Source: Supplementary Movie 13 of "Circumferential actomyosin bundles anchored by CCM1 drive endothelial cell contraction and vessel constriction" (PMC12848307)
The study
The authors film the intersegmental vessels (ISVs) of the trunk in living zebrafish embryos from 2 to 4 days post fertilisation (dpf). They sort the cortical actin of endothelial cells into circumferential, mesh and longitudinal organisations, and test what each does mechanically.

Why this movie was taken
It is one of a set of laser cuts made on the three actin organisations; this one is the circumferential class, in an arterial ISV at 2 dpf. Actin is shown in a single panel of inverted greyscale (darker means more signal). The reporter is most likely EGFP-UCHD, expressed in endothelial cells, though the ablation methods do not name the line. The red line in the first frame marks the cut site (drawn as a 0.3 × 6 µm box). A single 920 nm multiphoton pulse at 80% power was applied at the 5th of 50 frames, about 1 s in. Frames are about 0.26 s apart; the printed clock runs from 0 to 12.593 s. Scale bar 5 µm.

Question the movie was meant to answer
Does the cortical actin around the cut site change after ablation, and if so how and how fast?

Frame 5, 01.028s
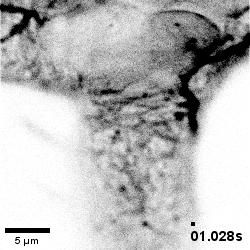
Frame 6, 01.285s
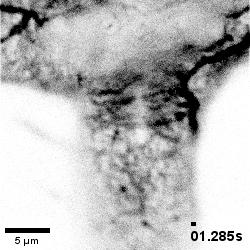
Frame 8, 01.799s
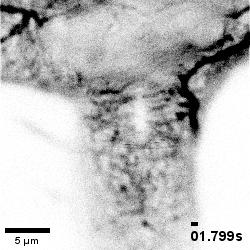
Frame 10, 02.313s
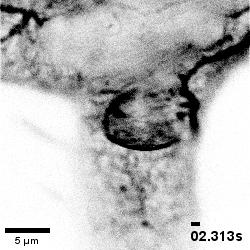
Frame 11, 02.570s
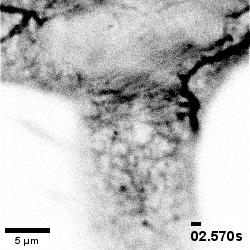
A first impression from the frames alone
Severed circumferential actin recoils outward on both sides, fast and then slowly. The notes record near-stillness before the pulse, then outward motion of actin on both sides (about 0.25-0.3 µm per flank within 0.5 s) that slows afterwards. Opposite motion of the two flanks cannot come from drift or bleaching. By the notes' comparison, mesh and longitudinal cuts leave a static strip, so tension seems to depend on actin organisation. Whether myosin or blood pressure supplies the tension is not shown.

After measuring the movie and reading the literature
Cut actin hoops spring apart in vessel wall
In the one cut shown, slicing the actin bundles that ring a small zebrafish artery made the wall on the two sides part by about a third of a micrometre within half a second and then more slowly, as the source paper already reports, but whether cell contraction or blood pressure supplied the tension was not tested.

What the movies cannot test comes first. No ablation with myosin blocked, heart stopped or pulse weakened is supplied, nor a cut in another direction through the same actin. The source of the tension, and whether actin organisation sets it, remain open here.

What is seen is clear, for one cut. Before the pulse the actin on either side of the line holds its spacing to within 0.005 µm. Half a second after it the flanks have parted by 0.33 µm, and by four seconds about 0.54 µm: a fast step of 0.30 µm, then 0.07 µm/s. The fast phase lasts about one frame, so its true speed is only bounded. All four bands along the cut separate, by 0.28-0.54 µm, and none of 54 sham lines elsewhere reaches 0.3 µm. Painting a motionless bleached strip gives at most 0.03 µm. Bleaching and drift therefore do not explain it.

It is less tidy than the first reader wrote. The wider field shears at the pulse, the lower vessel to the right and the upper left field to the left. As a result the flanks move in strictly opposite directions in three of four bands; in the lowest, only the right flank moves. The displacement is still about 0.16 µm at 3.5-5 µm from the cut. The best reading is release of circumferential tension in the wall.

One mesh and one longitudinal cut lack the fast recoil, though the longitudinal flanks creep to about 0.15 µm. With one movie per class this cannot show dependence on actin organisation. The circumferential cut runs along the vessel and tests hoop tension; the others run across it and test axial tension. A pressurised tube would show the same direction of difference, as engineered endothelial tubes do, and in the worm spermatheca myosin depletion did not change retraction. On the other side, the source paper shows that weakening myosin widens these vessels, which supports contraction but does not test recoil.

The recoil and the ranking, with 8-13 vessels per class, are in the source paper (Fig. 5f), so nothing central is new. One loose end remains. The plotted 4-6 µm/s over ten seconds would open 40-60 µm gaps, but measured gaps are under 3 µm. Dividing gap width by frame interval lands nearby but misses two of three bars; a unit error fits no better. Only the Source Data can settle it.

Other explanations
1. Bleaching that only looks like widening: against, at most 0.03 µm from painted strips; 0.02 for the flank motion.
2. Drift, twitch or whole-vessel shift: a shear really occurs at the pulse, but 0 of 54 sham lines part by 0.3 µm; 0.03 as the whole explanation.
3. Push from heating or a bubble: no bubble is seen and displacement is held and grows; mesh and longitudinal sites given nominally the same pulse hardly moved at first. Absorption is unmeasured at each site; 0.05.
4. Source of the tension, judgement only: myosin contraction mainly 0.2, blood pressure mainly 0.2, both 0.6. For myosin: the paper shows myosin on circumferential bundles, and dominant-negative Myl9b widens ISVs in 5 of 6 comparisons at P < 0.05 (Fig. 6f), a diameter test and not a recoil test. For pressure: blood is flowing, hoop stress is about twice axial stress in a closed pressurised tube (established mechanics), and pressure doubled recoil only circumferentially in engineered endothelial tubes. No movie separates them.
5. Site: the cut lies near the ISV mouth and a thick junction; not testable with one cut.

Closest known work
PMC12848307 (source; passages and Figs 5, 6 opened): same experiment, same recoil conclusion. Left as new: only the flank tracking, controls and two-phase time course of one cut.
PMC12176649 (passages opened), nearest independent paper: laser cuts in LifeAct endothelial tubes in two directions; pressure doubles recoil, circumferentially only. Same: directional hoop recoil in an endothelial tube. Differs: in vitro, tissue-scale wounds, imposed pressure.
PMC11518831 (passages opened): cut actin fibres in the C. elegans spermatheca retract fast then plateau; myosin depletion did not change retraction, occupancy did. Differs: organ and animal.
PMC4559901 (passages opened): severed stress fibres fitted by a viscoelastic model with a separate term for the length destroyed by the laser. Differs: cultured cells.

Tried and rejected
Single-frame half-maximum gap widths were corrupted by blood cells; replaced by multi-frame medians. Mean absolute step in gap width, net change per 10 s and width over elapsed time do not reproduce the bars in µm/s. The outside streak failed as a drift marker. Two-phase fits for mesh and longitudinal are meaningless (tau at its bound). Sham grids in those two movies yielded only 3 and 1 usable lines, so they are no control there. Small injected shifts in the mesh movie were overestimated (0.10 read as 0.13, 0.20 as 0.25). Small near-cut patches lose correlation after frame 10.

